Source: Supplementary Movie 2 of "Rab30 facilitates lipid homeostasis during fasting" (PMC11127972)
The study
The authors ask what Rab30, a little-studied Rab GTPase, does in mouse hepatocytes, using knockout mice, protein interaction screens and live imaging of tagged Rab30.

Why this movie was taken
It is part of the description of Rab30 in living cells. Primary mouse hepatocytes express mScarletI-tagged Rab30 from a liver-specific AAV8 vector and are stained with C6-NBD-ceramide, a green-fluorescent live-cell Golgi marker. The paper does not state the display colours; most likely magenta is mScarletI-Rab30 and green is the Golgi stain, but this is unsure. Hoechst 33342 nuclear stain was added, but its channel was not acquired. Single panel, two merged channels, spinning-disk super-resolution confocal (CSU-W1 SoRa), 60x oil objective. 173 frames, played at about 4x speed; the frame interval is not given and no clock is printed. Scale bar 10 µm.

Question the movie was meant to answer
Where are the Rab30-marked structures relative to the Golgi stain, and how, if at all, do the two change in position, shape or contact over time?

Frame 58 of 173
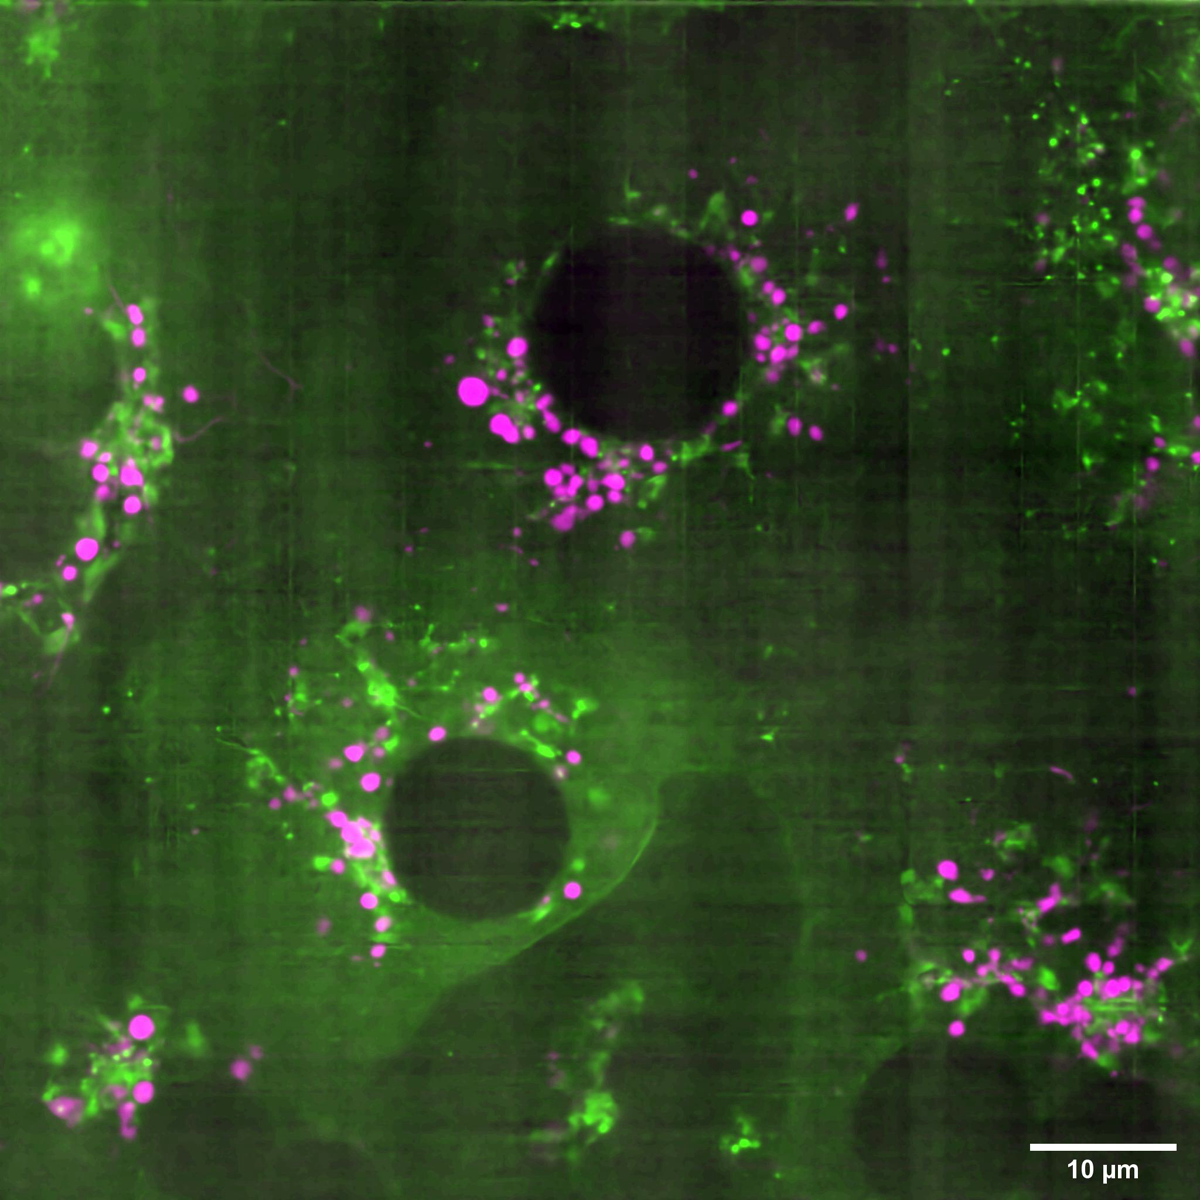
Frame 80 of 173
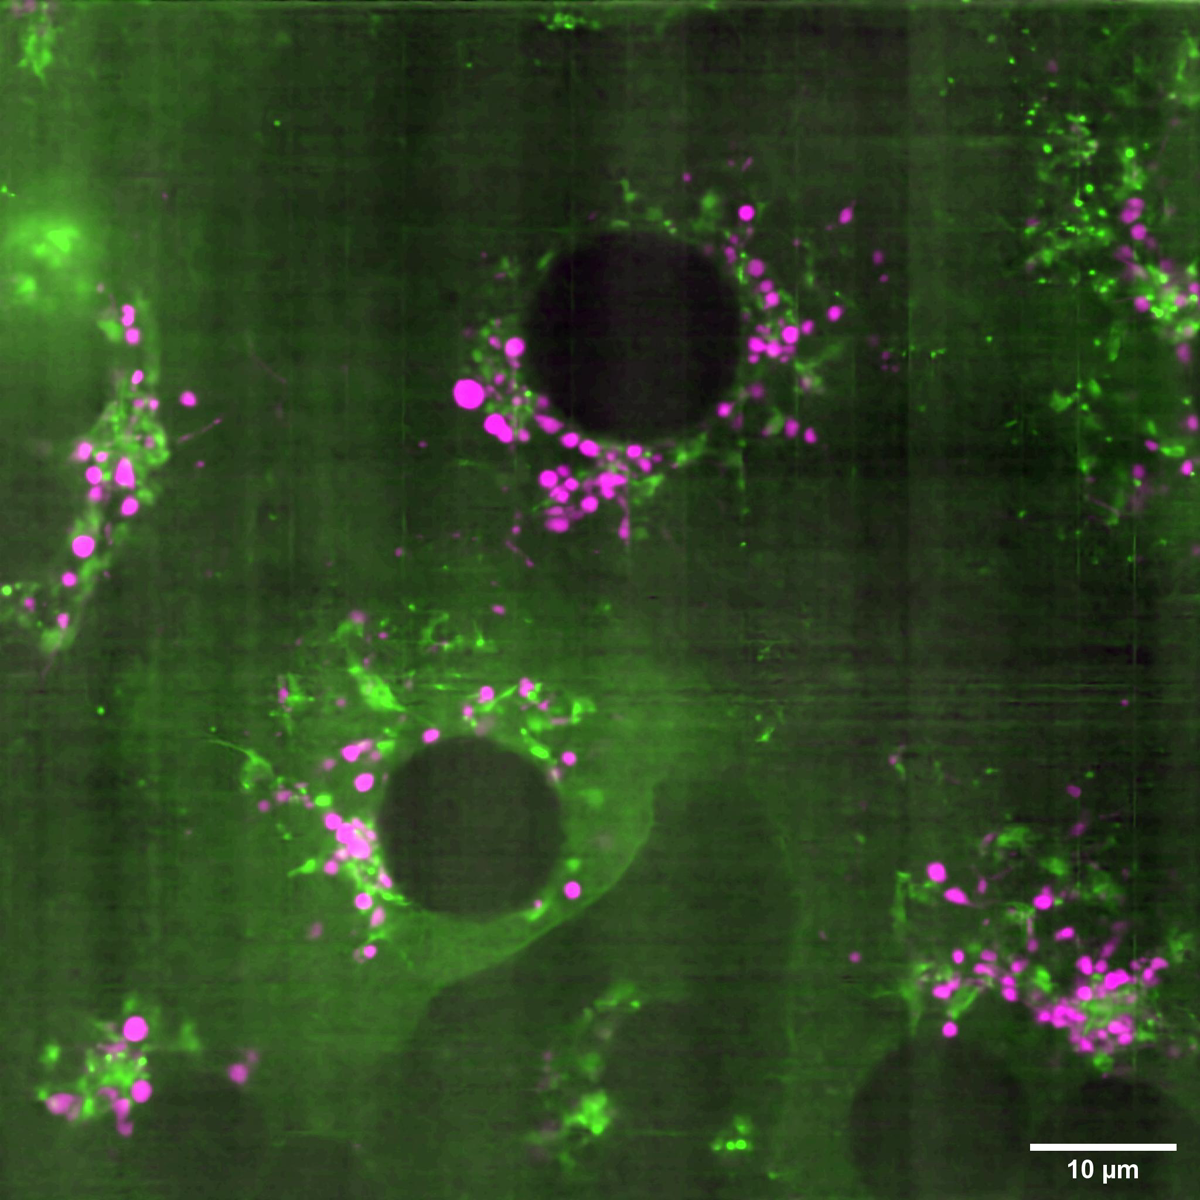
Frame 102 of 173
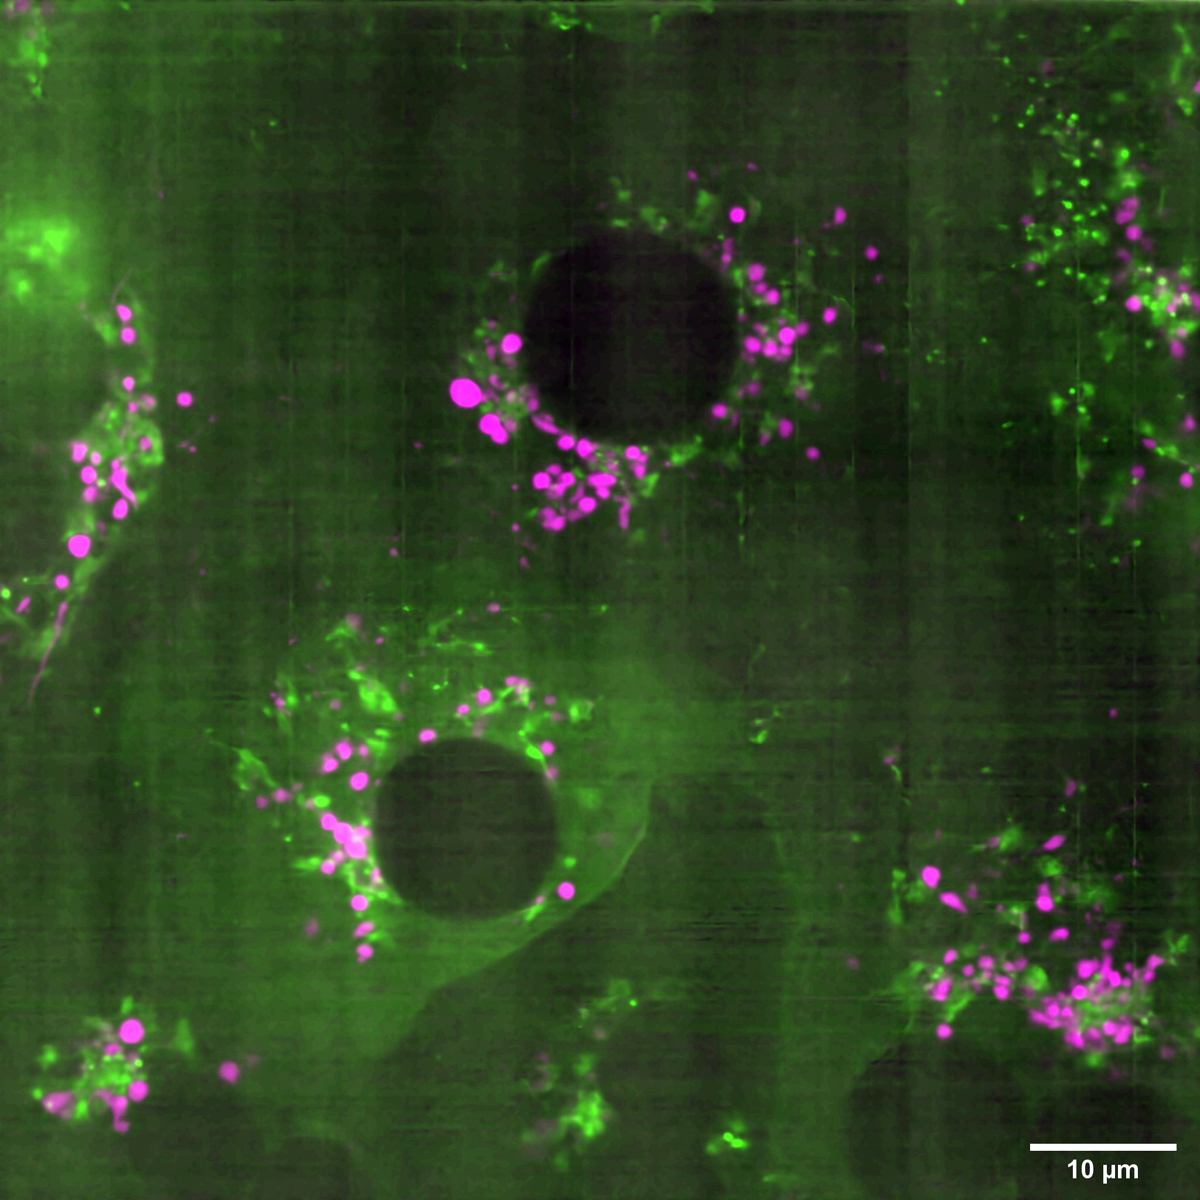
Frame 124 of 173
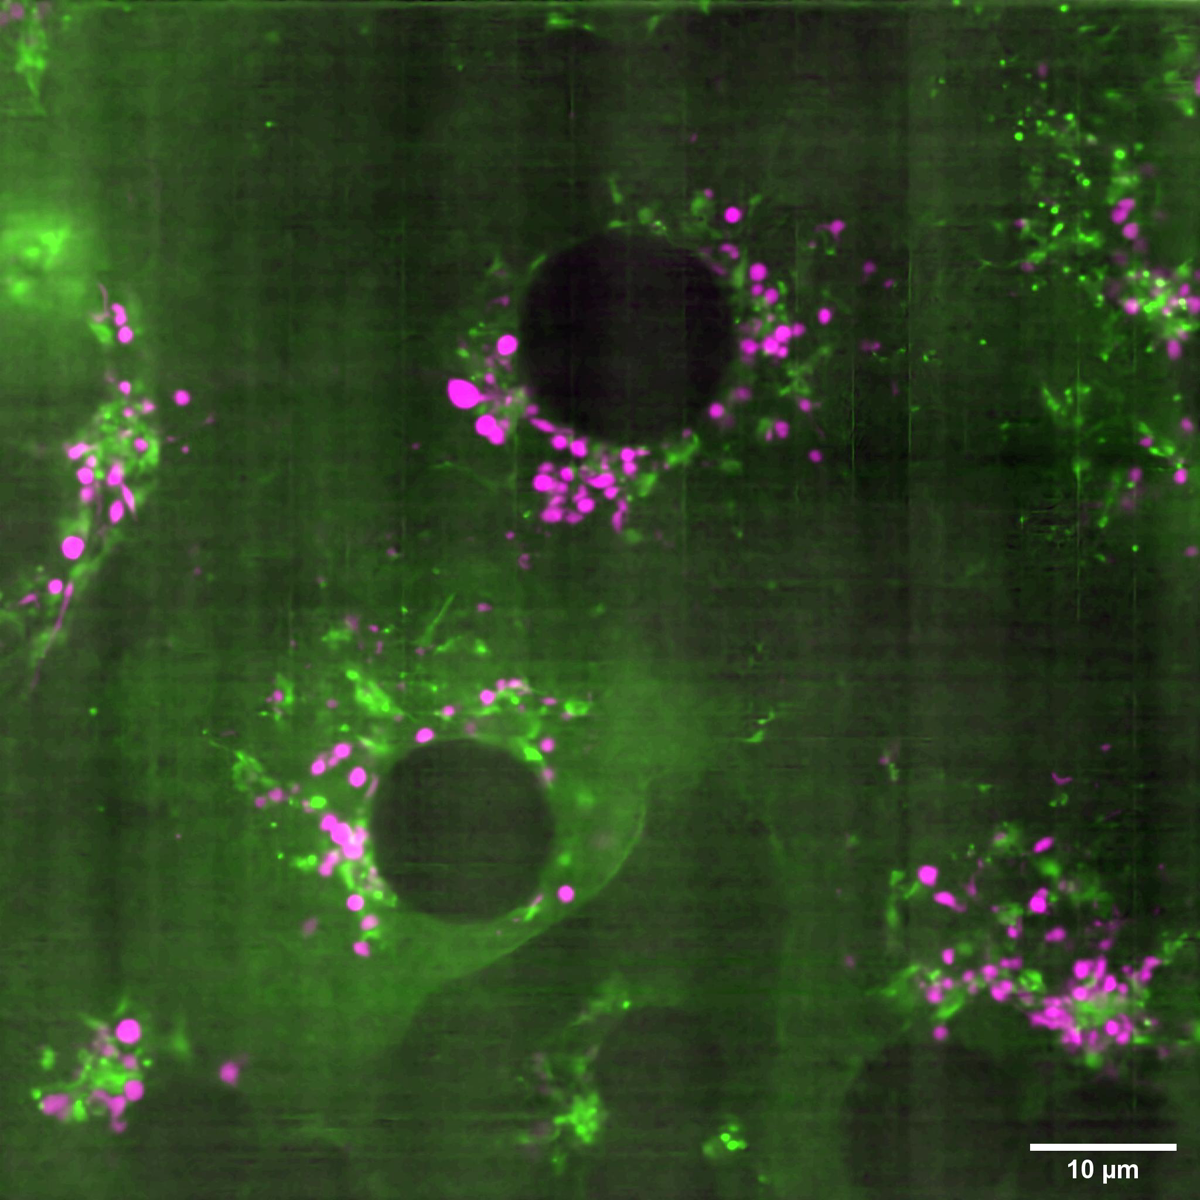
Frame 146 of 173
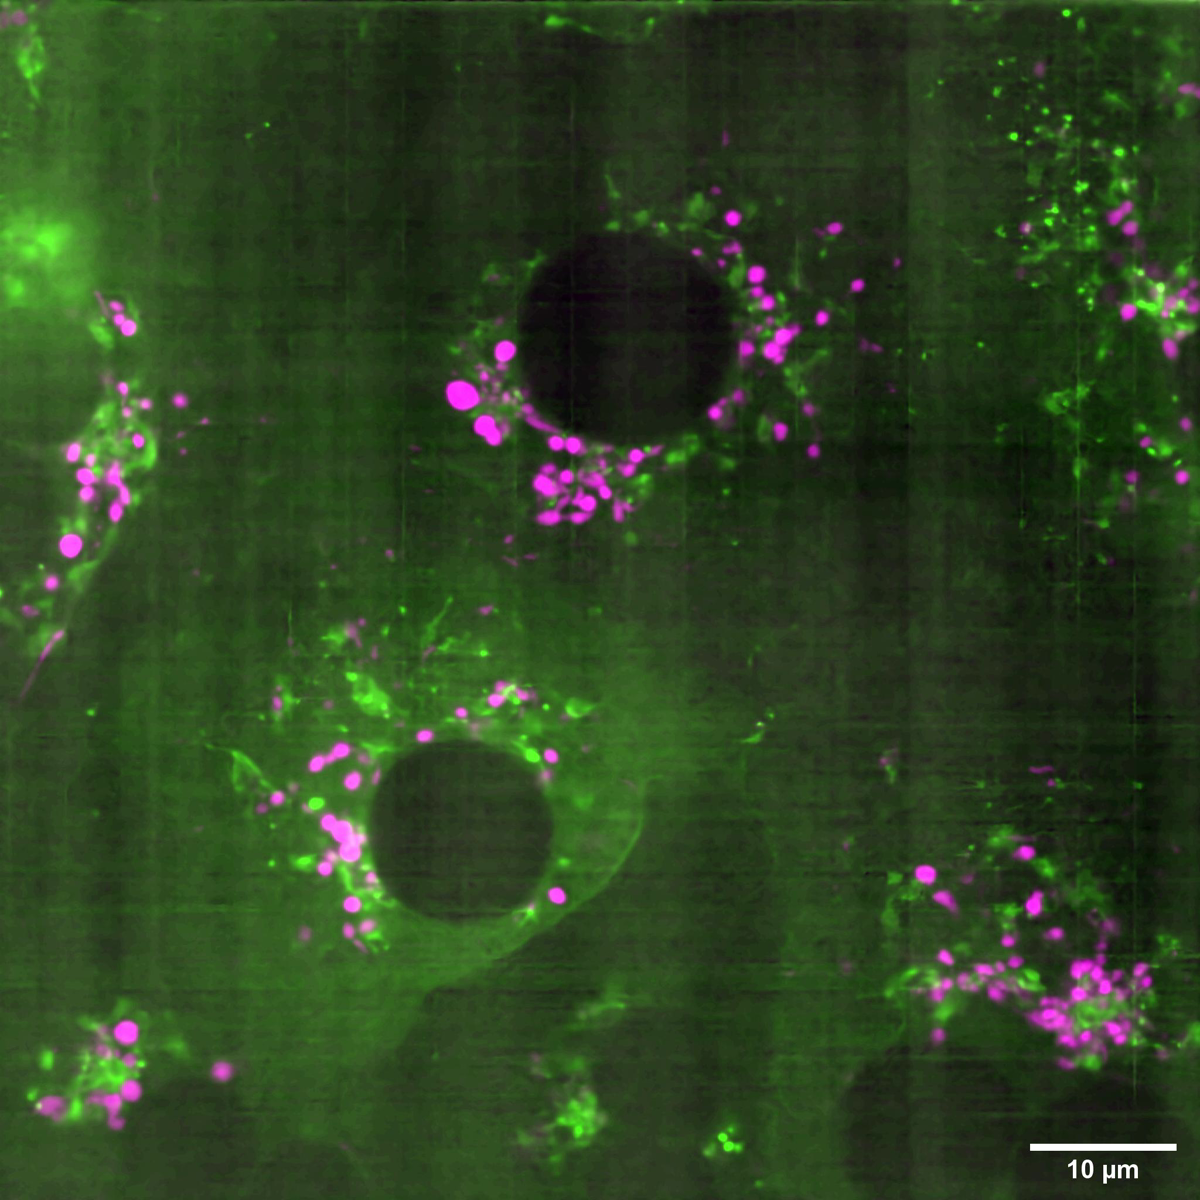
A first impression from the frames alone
Abrupt conversion of a round Rab30 body into a long thin process. The body carries only a faint tail for about 100 frames. Within a frame or two it is then replaced by a process about 7 µm long, which persists and slides (notes 5 and 6). Neighbouring round bodies do not change at the same moment, so a global focus jump is unlikely. Rabs are known to recruit motors and tethers. My inference is that bodies and tubules are states of one compartment, switched by motor engagement or by release of a constriction. A long quiet period followed by sudden change suggests a threshold event rather than steady pulling.

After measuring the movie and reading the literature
A Rab30 blob repeatedly stretches and re-rounds
In one mouse liver cell, a compact blob of Rab30-marked membrane spreads within a few frames into a thin strand about 7 µm long, along a line where a fainter strand could already be seen, and later gathers up again, so this is one step of a reversible change in one object and not a one-off conversion.

At the lower end of the left-hand cell's Golgi, a compact Rab30-marked body spreads into a thin strand at frames 99-102. The change is real and fast: length goes from 26 to 61 px in one frame and to 95 px, about 6.5 µm, by frame 102, and strand contrast jumps three times the usual frame-to-frame variation. A splice or global focus jump is unlikely: the adjacent body keeps its size and signal, and four other regions show no matching shift. This is one object in one cell, among about 98 objects per frame.

The first reader's history of it is wrong. A bright strand is there in frames 1-21 and fades as the body becomes compact over 21-25. The body slides abruptly at 33→34, and the tail brightens around 59 and 72. The strand forms again at 100, and over 141-147 the upper end runs about 3 µm down it and the object condenses. So no hundred-frame quiet period precedes a single threshold event. Nor is the strand new: an average of frames 86-99 shows a dim line in the same place.

The best account is one compartment in which membrane moves reversibly between a swelling and a tubule. Its key test, conservation of signal, came out mixed. Over 99→101 the body loses 6.9k and the strand gains 8.4k. Averaged over the windows around the switch, however, the strand gains 9.6k while the body loses 5.5k, so the sum rises 11% although the neighbour is level. It rises further and falls about 30% at the collapse. Saturation hides some loss but not all of this. Tilting of the strand through the single focal plane therefore probably contributes and could be the main cause. Motors, tethers, constrictions and tension were not imaged.

Each of the paper's other two movies holds one related event. In Movie 3 a body beside a nucleus becomes a strand within six frames; later the strand withdraws into another body while a round body is again at the original spot. In Movie 1 a strand grows and retracts within about ten frames, the event shown as membrane protraction in Fig. 2e. The passages read do not describe the Movie 2 object.

Repeated extension and retraction of single tubules is known for lysosomes. This is a new case of a known behaviour, useful as a caution: in stills, a swelling sliding on a dim tubule could pass for budding. Fast z-stacks with unsaturated Rab30 and a microtubule label would decide.

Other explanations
1. Tilt or local axial movement of one elongated object, bringing more of it into the focal plane. Probability about 0.25, and likely a partial contributor. FOR: the sum rises 11-20% at and after the switch and falls about 30% at collapse, while the neighbour stays level. AGAINST: the body dims in the same frame as the strand brightens, and neighbours do not shift in size.
2. The body leaves focus while an unrelated tubule enters. Probability about 0.07. FOR: in Movie 3 a strand and a body at one spot later separate, so overlap of two objects does occur. AGAINST: here one connected object on one line in frames 99-102, and a reverse change later.
3. Splice, dropped frames or global focus jump. Probability about 0.03. AGAINST: a check. The frame interval is unprinted.
4. Threshold event after a long quiet period, as first proposed. Not supported: earlier strand states and slides at 1-25, 33-34, 59-62 and 71-74. Motor engagement is compatible but untested.

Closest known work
Nearest: PMC11127972 (source, opened by passages). Same: a Rab30 body puts out a strand that retracts, in the same cell type (Fig. 2e, Movie 1). Left as new: one object changing between compact and strand more than once, on a strand visible beforehand, with measured body and strand signal.
PMC4574298 (opened by passages): the same tubular lysosome often extends and retracts while neighbours stay constant. Differs: lysosomes, fly muscle.
PMC12459091 (opened by passages): tubules as a metastable structure extended via JIP4 and retracted via RILPL1-dynactin, recruited by phosphorylated Rabs. Differs: damaged lysosomes, different Rabs, motor evidence.
PMC10203878 (opened by passages): microtubule- and kinesin-dependent tubules from stationary late endosomes/lysosomes. Differs: organelle and marker.
PMC11900186 (opened by passages): tension-driven bulges on membrane tubules. Differs: plasma-membrane retraction fibres.
PMC7039206 (opened by passages): Rab30 most efficiently co-rerouted with TPD54 vesicles. Differs: about 30 nm vesicles.
PMC4021352 (not opened, listing only): opposing motors shape ER-to-Golgi carriers.

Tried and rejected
A fixed-line kymograph and tail measure drifted off the strand and gave misleadingly low values after about frame 75; replaced by a per-frame ridge fit. The automatic search (14,125 links, main movie) gave four hits, all on this object; the hit at 130→131 is a strand broken by the threshold, not a real change. My first version said Movie 3 had no whole-body conversion; viewing the one unviewed hit showed a body-to-strand change there, so that statement is withdrawn. The two other Movie 3 hits were tubes brightening. The long-quiet threshold reading was rejected. Timing in seconds was not attempted: no frame interval is given.

